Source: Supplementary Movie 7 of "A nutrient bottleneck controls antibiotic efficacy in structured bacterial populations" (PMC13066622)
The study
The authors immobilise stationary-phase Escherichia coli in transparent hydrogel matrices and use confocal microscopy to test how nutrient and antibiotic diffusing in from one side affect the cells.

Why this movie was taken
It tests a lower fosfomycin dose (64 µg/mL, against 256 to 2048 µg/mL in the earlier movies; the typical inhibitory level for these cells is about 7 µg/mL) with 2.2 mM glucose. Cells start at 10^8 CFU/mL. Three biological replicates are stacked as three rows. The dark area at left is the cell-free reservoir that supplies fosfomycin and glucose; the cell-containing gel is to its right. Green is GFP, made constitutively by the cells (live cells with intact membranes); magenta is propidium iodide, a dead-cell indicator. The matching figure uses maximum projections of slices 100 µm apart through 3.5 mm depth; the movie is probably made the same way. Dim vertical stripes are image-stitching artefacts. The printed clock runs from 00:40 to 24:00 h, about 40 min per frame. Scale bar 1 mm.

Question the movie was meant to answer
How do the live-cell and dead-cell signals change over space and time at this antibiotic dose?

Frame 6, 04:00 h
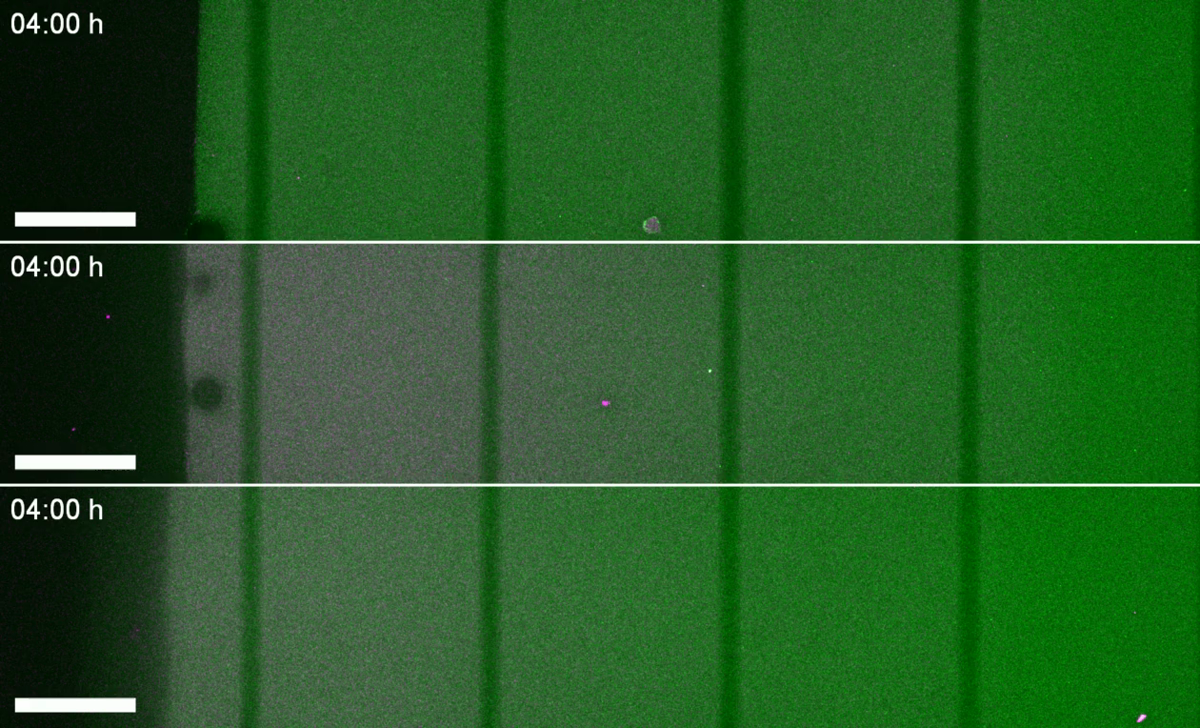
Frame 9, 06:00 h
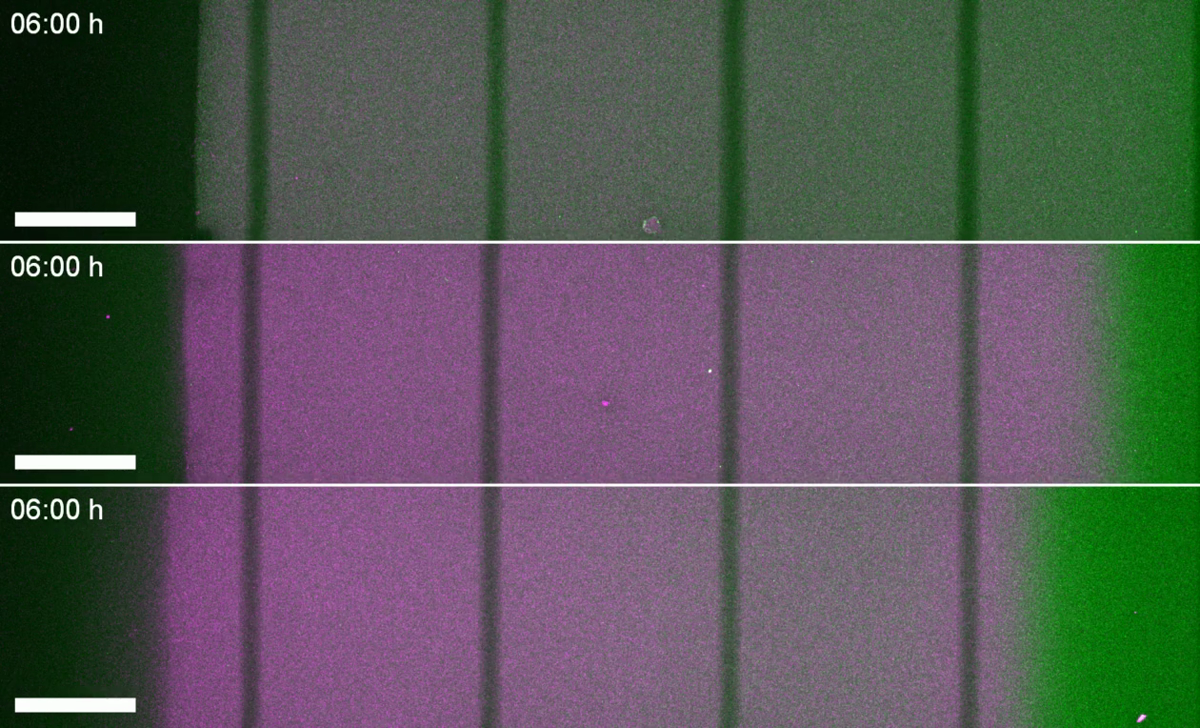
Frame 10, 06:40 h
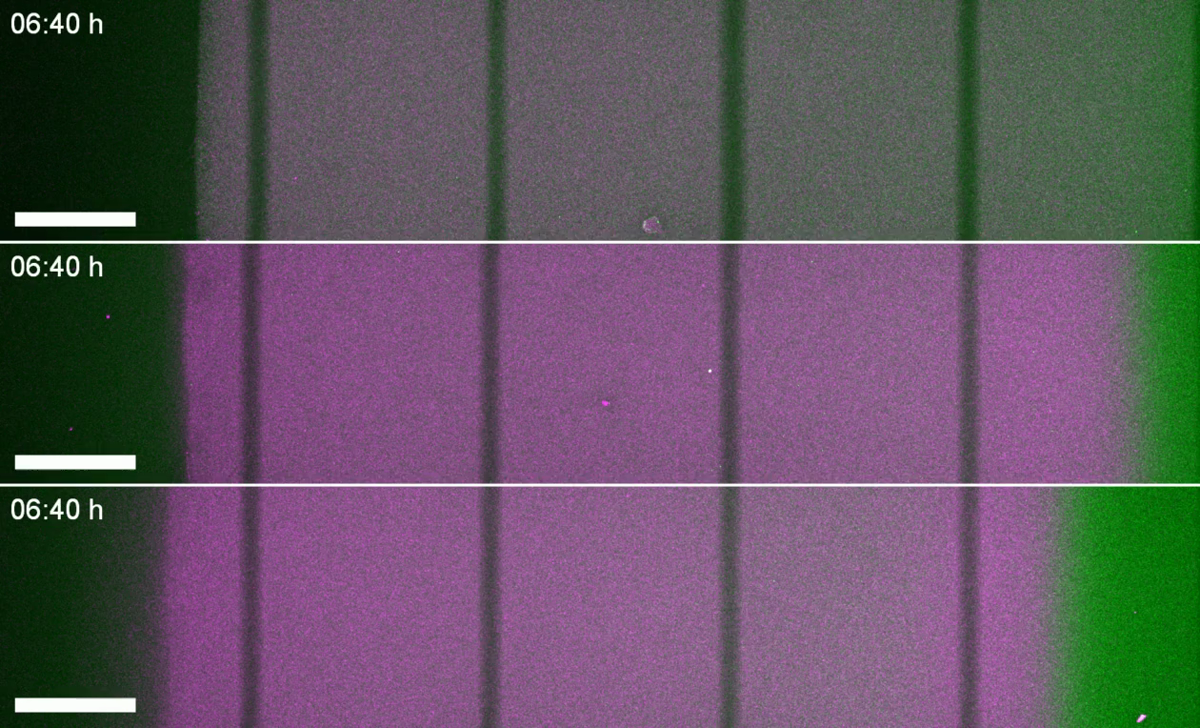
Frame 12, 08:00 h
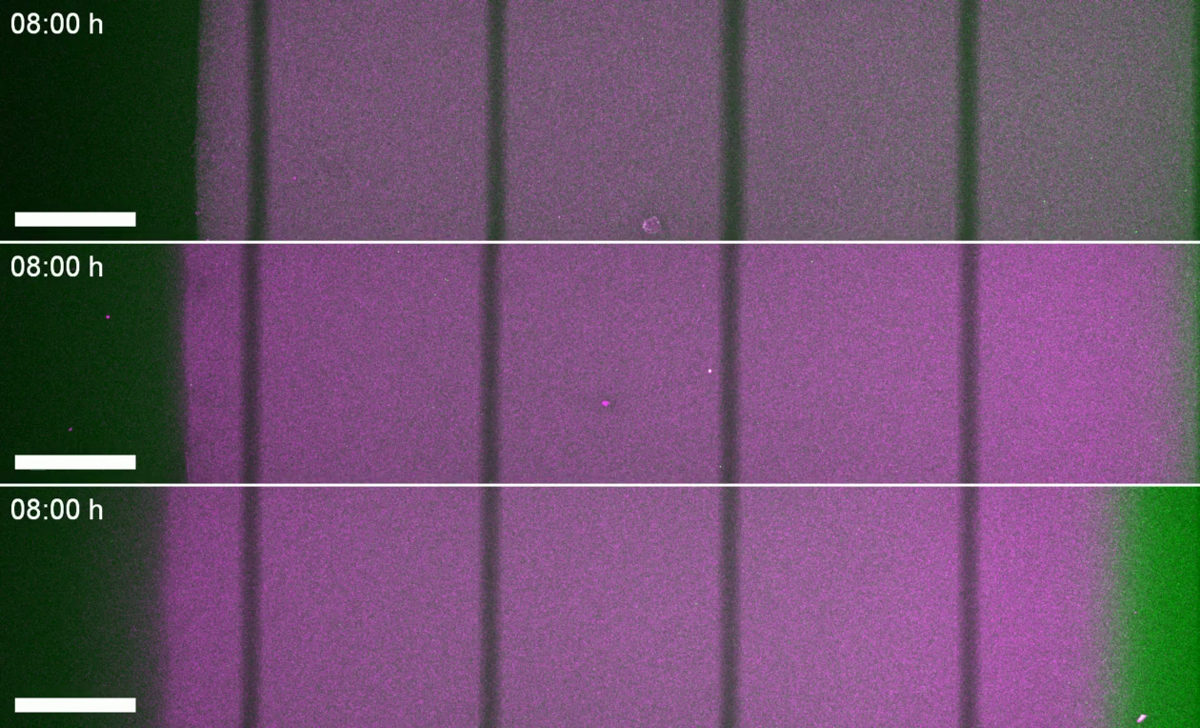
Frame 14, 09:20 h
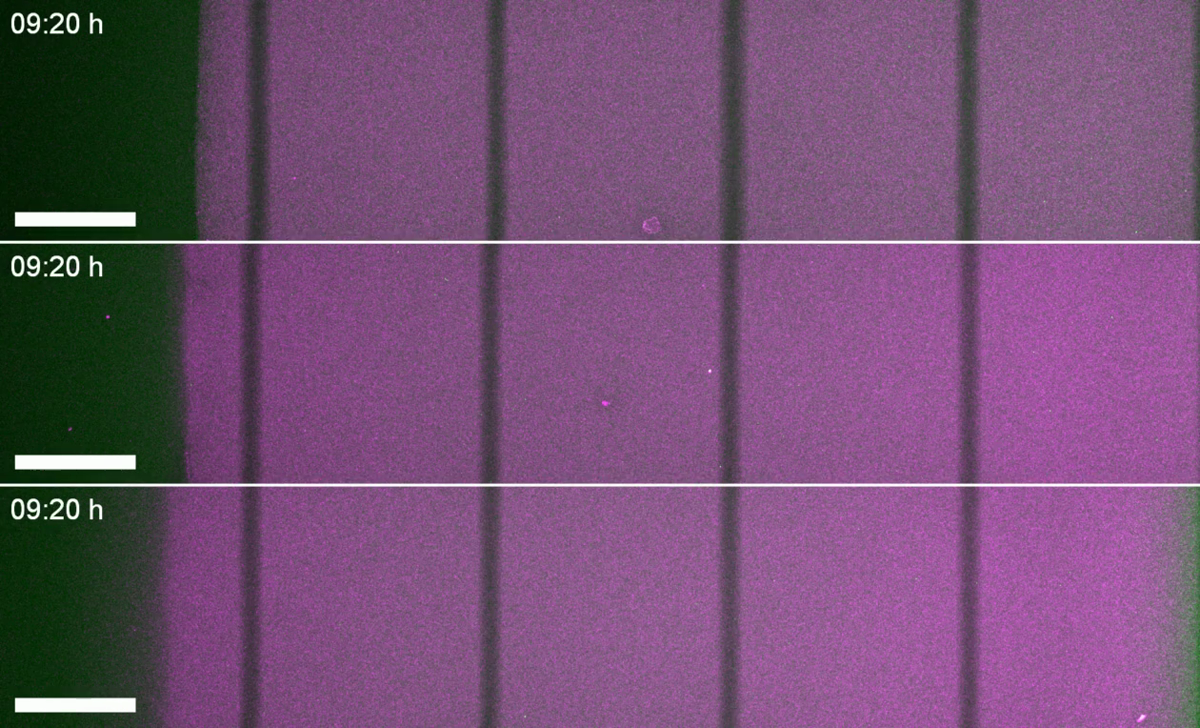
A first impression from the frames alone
The replicate that dies most weakly has the front that travels fastest. Seen: the top replicate takes up least propidium iodide, yet its GFP-rich zone retreats first. By eye the boundary is at about 7.1 mm at 04:00 and about 8.3 mm at 06:00. The middle and bottom replicates reach about 7.8 and 7.4 mm at 06:00. The weak, broad front is therefore ahead in space but behind in staining, and is not simply a delayed version of the others. Inference: fewer or slower glucose consumers in the top gel would let glucose and drug pass deeper while each layer wakes and lyses slowly. In the other two, strong uptake would hold the front back and sharpen it. If so, front speed and killing intensity trade off through the cells' own consumption. The notes record the top replicate's diffuse death but not this inversion.

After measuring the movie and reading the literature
Slowest-dying gel shows the earliest faint dye front
In one of three bacterial gels the faint first trace of dead-cell dye reaches the far end about an hour before the others, but strong staining comes later through most of that gel, so its death front as a whole is not faster; slower sugar use and slower dying could explain this but were not tested.

Untested first: nobody measured glucose, viable counts or temperature in these gels, so the cause is inferred; the odd replicate may be one culture.

Stationary-phase E. coli in a gel die when glucose and fosfomycin diffuse in together. The first reader proposed that the weakest-staining replicate has the fastest death front. The pixels show something narrower, in 1 of 3 replicates.

Staining comes in two stages. A faint propidium iodide (PI) step sweeps most of the gel within about four hours; strong staining follows. The faint step is synchronous in top and middle gels from 3 to 7.5 mm. Only at 8 mm does the top lead, at 4.6 h against 5.4 and 6.2 h, roughly one frame ahead of the middle. Strong staining is reversed: the top is last to 7.5 mm, by 1.5-1.7 h near the source, and never first. Ranking thus depends on threshold. GFP does not retreat first in the top gel: at 7.8 mm it drops at 9.3 h against 7.3 h. What is weak there is GFP brightening before death.

The top row repeats this partially in 2 of 2 other same-series movies. At a quarter of the dose (S8) it leads clearly only near 7.5 mm and is not last in strong staining beyond 7 mm. At tenfold density (S9) it leads at 2-3 mm but not at 5 mm. The inversion is absent in 3 of 3 movies of the other series; in S2 the furthest front also stains fastest, against a general trade-off.

A late start and weak dye fit poorly, since the first step is on time and as high as in the middle gel. Re-coding the paper's graded equations, slowing uptake, growth and death together gives an earlier deep first stage and later bulk death near the source, converging at 8 mm. Lower density plus slower killing fits equally; either change alone does not. Model times are far too late, so only direction counts. Slower tempo is my best reading at about 40%; a cooler gel or fewer viable cells remain open. Drug passing deeper through reduced uptake is unsupported: the paper calls uptake negligible.

Fig 5A shows only the bottom row; the text calls repeats similar; fronts use one PI threshold; S7 shows other doses. I found the inversion nowhere in what I read. The source paper is the nearest known work, and lysis tracking growth rate is established for beta-lactams. What is left is a small replicate-level case of known principles. Graded wake-up rates with plate counts and a glucose sensor would decide it.

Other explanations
Fewer viable consumers plus slower killing (20%). Fits the model as well as slower tempo. Starting GFP does not show fewer cells in S7 (103/102/108) or S8 (102/100/108), but GFP does not report viability. Untested: plate counts.

Fewer consumers alone (5%). For: the lowest-GFP replicate leads in 3 of 3 other movies (S2-S4). Against: the model then leaves near-source killing unchanged (2.9 h both at 1 mm); the top row lags there by 1.5-1.7 h.

Cooler well, preparation day or oxygen (15%). These would slow tempo too, and the movie cannot separate them from culture state. For: the top row is odd in all three same-series movies. Untested: well temperature.

Weaker PI loading or detector gain (10%). For: plateau about 10% lower. Against: early step as high as in the middle row (frame 4 at 3 mm about 25 against 22); delay persists after normalising to own peak; GFP loss is also later.

Chance among replicates (5-10%, n may be 1); order varies in S2-S4.

Late start or frame offset (under 3%) for top against middle: the dim step is synchronous. The bottom row's 0.3 h lag could be an offset.

Noise or tilted edge (under 5%): sub-band SD 0-0.1 h. Gel thickness cannot be tested from projections.

What dim PI means (early dying subset, partial leak, or slices at some heights first) is untested.

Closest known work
PMC13066622 (source, opened) is nearest: same system, consumption holds the front back, and growth, death and uptake rates set its progress. It differs by comparing roughly tenfold dose and density changes with one PI threshold. What is left as new is only that, in one row of each of three movies, early and late PI stages rank replicates oppositely over part of the depth.

PMC10333910 (opened): beta-lactam lysis rate linear in growth rate, citing Tuomanen 1986 and Lee 2018. Same: slow cells die slowly. Differs: well-mixed, another drug, no front.

PMC12919227 (opened): nutrient consumption and front spreading in colonies. Differs: growth, no killing.

PMC4770409 (abstract only): wake-up kinetics and ampicillin sensitivity in E. coli; liquid culture.

PMC6482146 (abstract only): PI-positive cells can be metabolically active, a caution on reading dim PI as death.

No search result (six searches) reports opposite ranking of early and late death fronts.

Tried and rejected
- GFP as front marker: it stays within about 5% as the dim 'front' passes the top row, and brightens ahead of death in the others.
- Row time offset: top and middle dim steps are synchronous at 3-7.5 mm.
- PI gain: own-peak normalisation keeps the delay.
- Lower density alone: near-source killing is not delayed in the model.
- Slower growth and death with unchanged uptake: the model delays both stages at depth.
- General trade-off of front speed and killing: not supported in S2-S4; in S2 the furthest front stains fastest.
- Speed against starting GFP: lowest GFP leads in 3 of 3, full order holds only in S4, and it does not explain S7.
- Absolute comparison with S4: slice number, resolution and display differ.
- Corrected from my first report: checks used a simplified hard drug threshold (32 also a critical glucose of 0.04 mM); a check uses the graded published form. It weakened my claim, because lower density plus slower kinetics now fits as well as slower tempo, and strong death no longer lags at 8 mm. I also wrongly wrote 8 searches (six), and 'last everywhere' does not extend to S8.

